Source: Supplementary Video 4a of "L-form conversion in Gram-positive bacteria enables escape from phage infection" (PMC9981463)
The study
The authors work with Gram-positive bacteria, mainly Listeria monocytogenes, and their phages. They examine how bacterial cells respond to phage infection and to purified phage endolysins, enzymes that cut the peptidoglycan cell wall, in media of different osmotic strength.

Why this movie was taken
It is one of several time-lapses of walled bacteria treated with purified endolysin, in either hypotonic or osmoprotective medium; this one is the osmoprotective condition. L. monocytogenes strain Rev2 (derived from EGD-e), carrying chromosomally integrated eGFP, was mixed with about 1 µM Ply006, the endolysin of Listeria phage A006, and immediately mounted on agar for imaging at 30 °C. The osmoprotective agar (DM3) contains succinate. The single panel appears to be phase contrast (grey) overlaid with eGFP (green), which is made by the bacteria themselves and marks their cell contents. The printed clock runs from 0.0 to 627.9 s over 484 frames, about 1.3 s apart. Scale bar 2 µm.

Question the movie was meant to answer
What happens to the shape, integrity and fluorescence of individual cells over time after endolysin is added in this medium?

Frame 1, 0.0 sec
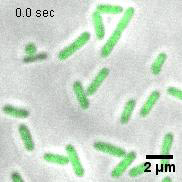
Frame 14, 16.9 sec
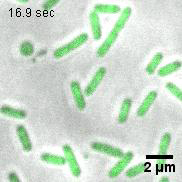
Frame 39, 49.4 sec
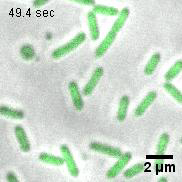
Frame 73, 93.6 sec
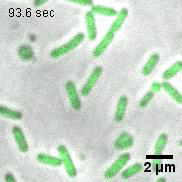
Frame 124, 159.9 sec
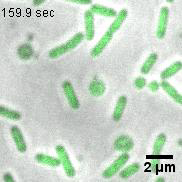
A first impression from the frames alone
One breached rod becomes two sealed spheres instead of draining into one. Seen: a bright bleb forms at one pole and stops widening within a few seconds, staying attached for about 30 s. The remaining rod then rounds into a second sphere instead of emptying into the bleb. Both keep eGFP to the end. Known: wall-free bacteria can proliferate by irregular membrane scission. Inference: pinching at the wall gap could split one cytoplasm during wall escape, with no septum or growth, perhaps leaving one body without a chromosome. An existing septum inside the rod would explain it equally well.

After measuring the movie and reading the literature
One leaking bacterium becomes two wall-free spheres
In one Listeria rod treated with a wall-cutting enzyme, part of the cell squeezed out of one end as a ball and about 30 seconds later the rest popped out as a second ball, so one rod left two lasting wall-free bodies; how they were sealed apart was not tested.

The tests that would settle this, a membrane dye, photobleaching, a septum marker and a nucleoid dye, are not in the movie and cannot be run. What follows concerns one rod.

Phage endolysin cuts the cell wall; in osmoprotective medium the cell body can leave through the hole and survive as a wall-free sphere. Here one rod leaves two. It is intact at frame 58; a bleb sits on its pole at frame 59 and is near final width within a few frames; both parts stay together to frame 83; at frame 84, within 1.3 s, the rod has been replaced by a second sphere. Both last to the end. The second sphere did not round up in place: it appears about 0.7 um away at the breached end, so it was expelled. By threshold its volume matches the last remnant, about 0.20 fL, though an aperture measurement shows eGFP falling 24 % at that step, so some loss is possible.

Was it one cytoplasm? The main rival is a closed septum before the breach. Against it, eGFP fell along the whole rod, and at frame 60 the remnant still occupied nearly its full length with the bleb outside the old pole; an emptied polar compartment should have left a vacant end. Over 8 s the rod's eGFP fell from 13,842 to 9,065 and the bleb's rose from 4,242 to 8,334. The neck signal then fell until about frame 76. Not all evidence is this tidy: the bleb was moving toward a green neighbour, its later phase gain is not distinguishable from zero, and the rod profile has a shallow eGFP dip away from the neck. I favour extrusion through a gap followed by closure there, at about 70 %; closure is inferred.

Five of seven breached rods followed in this movie leave two or more bodies, but the even split is one of seven, and two later events were not followed. The close-up movie shows one of the same cells, so there is no independent repeat. A nearby constricted rod, whose halves opened at frames 207 and 292, is a likely septum case.

The source paper already proposes puncture, filling while connected and scission, shows necked and detached blebs and prints this field with the two spheres. Extrusion through endolysin holes is known in B. subtilis and passive splitting in Listeria L-forms. What remains new is the remnant leaving as a second sphere, in one cell: a new case of a known kind.

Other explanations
(a) Closed septum before breach, bleb from a polar daughter: about 18 %. Against: the eGFP drop is along the full length, there is no empty polar segment at frame 60, and signal shifts for about 8 s. For: the remnant keeps its content and leaves separately; the profile before breach has a shallow eGFP dip near 1.3 um, which is not at the later neck (1.9-2.0 um) and is within the scatter along the rod, but a septum without a notch would be invisible here. In the same field a constricted long rod opened half by half, at frames 207 and 292, so septum-bearing cells are present.
(b) A thread below resolution still joins the two spheres: about 8 %. A gap is visible at frames 85-100; they touch again at the end.
(c) One sphere from another cell: about 2 %. Against: frame-by-frame continuity and unchanged neighbours.
(d) Focus or compression artefact: below 2 %.

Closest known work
Nearest: PMC9981463 (source, opened in passages). Same: bleb extrusion at a pole, connection, proposed scission, and this very field printed in Fig. 3h. Differs: fate of the remnant and number of bodies per rod not described in what I read. What is left as new is only the description of one remnant leaving as a second, similar-sized sphere about 33 s after the bleb.
PMC5589764 (opened in passages): B. subtilis prophage endolysin makes holes, membrane is extruded, rounds up and detaches. Same principle; but vesicles, with most parent cells dying or ghosts.
PMC5123018 (opened in passages): Listeria L-forms make external vesicles joined by strands, continuity shown by photobleaching, about one third of offspring viable, genome share by chance. Same principle; but growing L-forms, not wall escape.
PMC5847170 (opened in passages): lysozyme-aided emergence of small L-forms from B. subtilis rods; no account found of one rod splitting in two.
PMC10272550 (opened in passages): defines L-form escape; no splitting found.
PMC3565739 (abstract in search only): theory of wall hole size and membrane protrusion.

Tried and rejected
Threshold segmentation fused the bleb with the rod or the neighbour in many frames, so I used an axis kymograph and a neck-based split. The bleb's higher eGFP-to-phase ratio (about 2.6-2.9 against 1.5 in rod and second sphere) was rejected as a sign that the nucleoid stayed behind: halo and a green neighbour bias both values that way. The bleb's volume change after frame 62 (0.10 to about 0.125 fL) is too near the resolution to use. The claim that the remnant left without any loss was dropped, because aperture and threshold sums disagree. Viability cannot be judged in 10 minutes.

